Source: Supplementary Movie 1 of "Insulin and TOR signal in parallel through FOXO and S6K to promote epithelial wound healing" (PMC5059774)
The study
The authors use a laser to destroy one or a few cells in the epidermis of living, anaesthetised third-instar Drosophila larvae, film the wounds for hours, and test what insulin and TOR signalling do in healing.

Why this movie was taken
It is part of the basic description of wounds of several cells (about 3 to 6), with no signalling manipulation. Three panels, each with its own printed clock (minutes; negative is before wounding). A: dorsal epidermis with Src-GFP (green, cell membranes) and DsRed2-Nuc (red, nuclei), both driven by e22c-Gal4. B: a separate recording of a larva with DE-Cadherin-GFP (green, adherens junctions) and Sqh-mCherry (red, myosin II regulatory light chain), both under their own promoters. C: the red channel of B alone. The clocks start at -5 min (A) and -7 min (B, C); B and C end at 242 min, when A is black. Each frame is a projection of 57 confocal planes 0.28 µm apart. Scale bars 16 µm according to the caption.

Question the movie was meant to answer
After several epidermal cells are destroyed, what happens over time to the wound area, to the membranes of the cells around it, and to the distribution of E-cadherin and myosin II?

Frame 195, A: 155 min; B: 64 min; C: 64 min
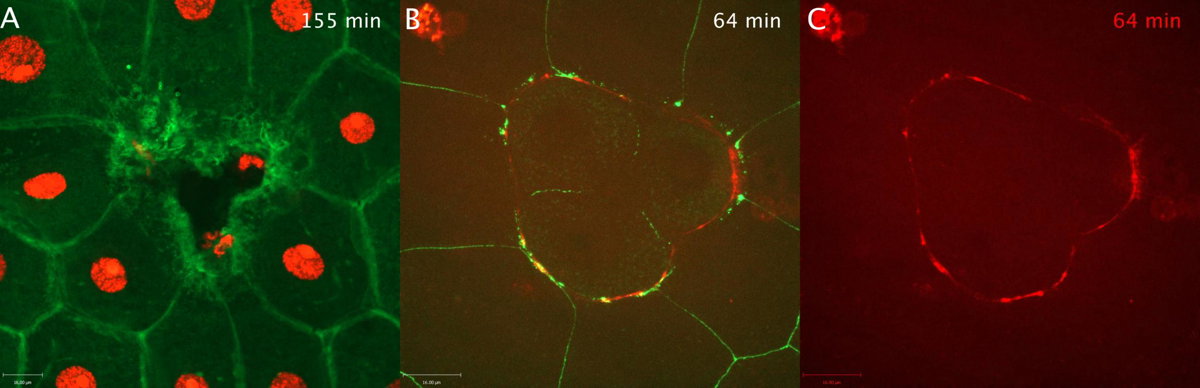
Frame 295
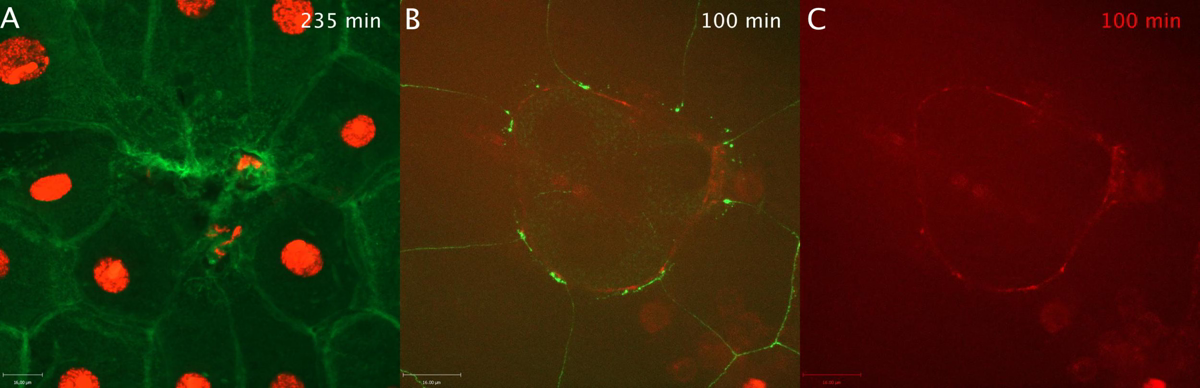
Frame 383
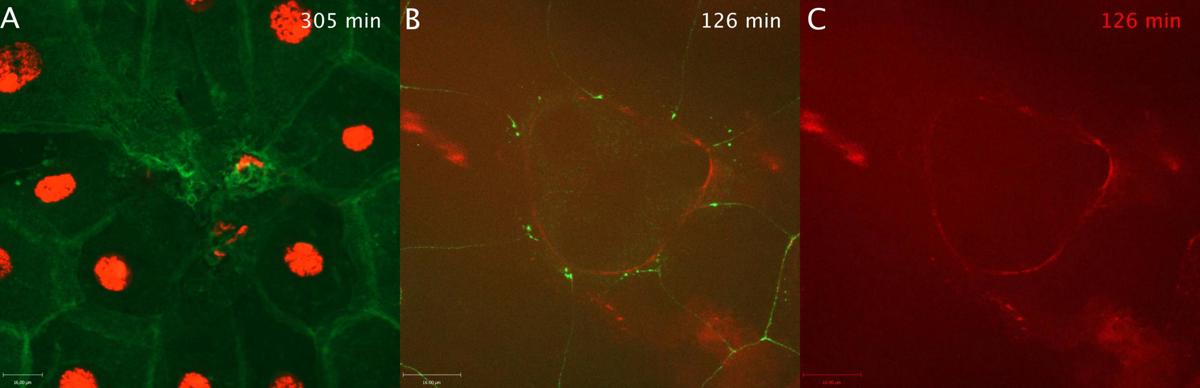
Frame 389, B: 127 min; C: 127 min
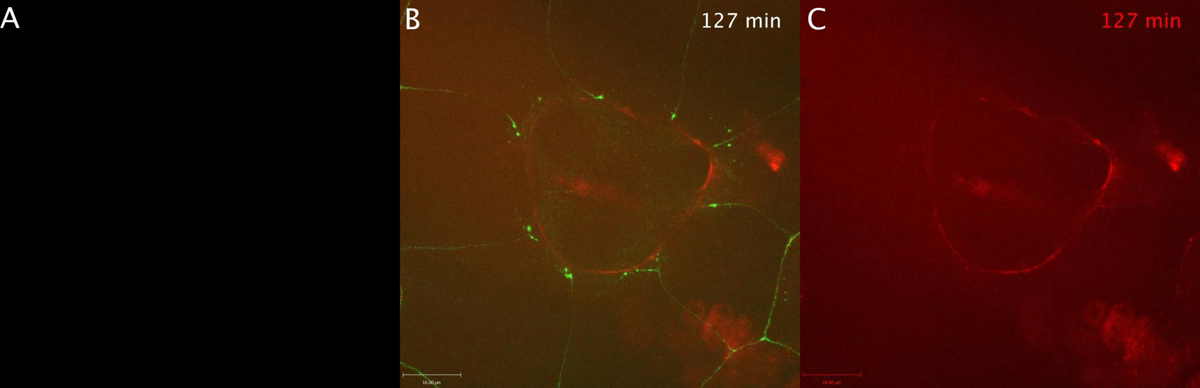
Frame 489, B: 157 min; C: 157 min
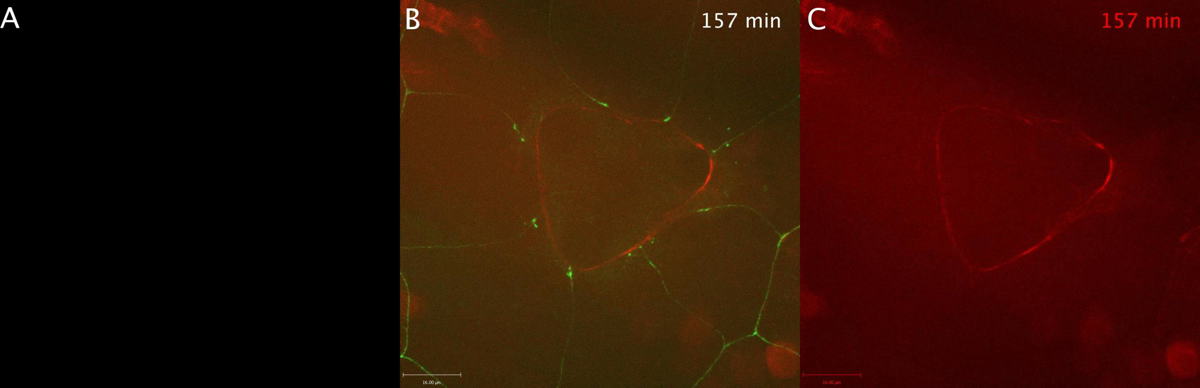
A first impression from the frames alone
The contractile edge moves off its adherens junctions, which later catch up only at some survivor contacts. Frames: myosin and E-cadherin coincide on the margin at first. From about 64 min myosin advances while E-cadherin clusters stay near the old margin, at the ends of contacts between survivors. Much later (about 177-242 min) some survivor contacts lengthen inward and reach the edge, while clusters elsewhere never do. Established: purse strings are usually described as anchored through adherens junctions, and fly embryos remove E-cadherin from the wound edge. Inference: the edge may pull through other attachments (integrin, cuticle or residual cadherin below detection), with survivors zipping new junction behind it contact by contact.

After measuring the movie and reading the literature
Myosin cable pulls ahead of E-cadherin clusters
In one three-cell wound in fly larval skin, the contracting myosin ring moved a few micrometres ahead of most of the adhesion-protein clusters it had started with, and at one cell contact out of eight a thread of E-cadherin clearly grew forward and rejoined the ring.

Limits first: one wound, seen in projection, with heavy bleaching. The tests that would establish detachment, cross-sections and a cable cut, cannot be run on this file.

In this three-cell wound E-cadherin and myosin begin together on the margin, within about half a micrometre from 9 to 31 min. The peak of E-cadherin then falls behind, usually 1-3 um outside the cable after 100 min, with clusters up to 5-8 um away. Kymographs on opposite sides show the cable inward of the clusters (3 of 4 drawn; at the bottom contact E-cadherin stays just behind), so a channel shift is not the cause. Of eight tracked contact tips, six moved inward less than the cable, three of them by more than 2 um. Two moved more, one of these because the track jumped.

The first reader's place and time need correcting. Separation starts beside the thick myosin segment, at about 48 min; the left side follows at about 90-100 min. Clear catching up was seen at one contact of eight, the upper right. There a cluster splits at about 82 min: one part stays almost still in the image, the other advances about 6 um and meets the cable at about 137-147 min. Another upper-right contact may do the same, but the cable trace there is weak.

Three measurements speak against a strong reading. Between 9 and 73 min the margin median fell 12-fold, but its mean fell only 3-fold, no faster than survivor contacts (2.9 to 5.5-fold). E-cadherin therefore became clustered; net removal is not shown. Some E-cadherin signal remains on the late cable. And the only other two-marker wound opened, a single-cell one, keeps 0.82-0.94 of bright E-cadherin at the cable until the cable fades, so the whole-margin gap repeats in 0 of 1.

The source text says E-cadherin is gradually lost from the wound side while the cable persists. Supplementary Fig. 1G shows clusters outside the ring at 120 min without comment. The nearest paper opened, PMC6826034, reports reduced junction proteins between wound-edge cells of larvae and normal healing without E-cadherin or beta-catenin, and reviews edge loss with gain at vertices in embryos. The key embryo paper could not be opened. What remains new is modest: the measured lag and one rejoining thread.

What holds the edge is untested. Integrin, septate junctions and cuticle are guesses, and a tilted edge could explain part of the gap.

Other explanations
1. Tilt: cable and E-cadherin at different depths of one sloping edge, separated by projection (about 25%). For: only a projection exists; basal lamellipodia are reported (Supplementary Fig. 3A). Against: gaps differ between neighbouring contacts, and one contact has both a slow and an advancing structure. The deciding test, cross-sections, cannot be run on this file; a 1-3 um gap could be tilt.
2. Clusters are debris, vesicles or dead-cell-side remnants: likely for isolated puncta (about 40%), less for contact tips (about 15%), which are continuous with contact lines.
3. The advancing thread is old cadherin sliding or stretching, not new junction (about 40%). Its peak falls from 110 to 55-70 as it advances, under bleaching, so no gain is shown.
4. Residual E-cadherin on the cable below detection: cannot be excluded late. At 122 min margin median 5, mean 13, blank 3, contacts 6-15.
5. Channel shift or whole-field drift: excluded as the cause, because the peaks coincide early and the cable is inward of clusters on opposite sides. Drift was not removed from absolute positions; an outer vertex moved 4.7 um towards the wound, so 'stationary' means slow in the image.
6. Tracing error: blood cells disturb some red frames; the main gap is also visible without the trace.
7. Survivor fusion: known in pupal wounds; may fade contacts, does not predict the thread; not tested.

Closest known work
Nearest opened: PMC6826034 (passages). Same: larval epidermis, less E-cadherin and beta-catenin between wound-edge cells, normal healing without either; it reviews embryo work in which E-cadherin falls at the wound perimeter and rises at vertices between wound-edge cells. Differs: live E-cadherin with F-actin at 15 min and 1 h; passages read do not describe a cable moving ahead of clusters. What is left as new: the measured lag after 1 h and one thread rejoining the cable.
PMC5059774 (source, opened): same recording; loss in words, clusters outside the ring visible in Supplementary Fig. 1G.
PMC13597085 (passages): pupal wounds, cell fusion, E-cadherin used to mark the leading edge.
PMC4555830 (Hunter 2015): attempted, not available; known here only through PMC6826034, so it may contain the same separation.
PMC4309897: abstract only; cable closure over non-adherent gaps.

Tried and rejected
Rejected: 'especially the side opposite the thick segment' (separation starts beside it); 'about 177 min' as start of catching up (starts about 82 min, joins about 137-147 min); 'some contacts reach the edge' narrowed to 1 clear case of 8. My first report said E-cadherin loss at the edge beyond bleaching was shown; the margin mean does not support that, so it is withdrawn. It also said the upper-left contact never reaches the edge; a faint green spot lies on the cable near it late, so that is withdrawn too. It called the second upper-right tip track a jump; on the picture it follows its cluster, lagging 5.4 um at 111 min and 1.0 um at 155 min, a possible second catching up, not counted because the cable trace there is weak. First trace cut off the lobes, replaced. First kymographs gave no picture, repeated. Not run in time: an offset measure without radial contacts; drift-corrected tracks.

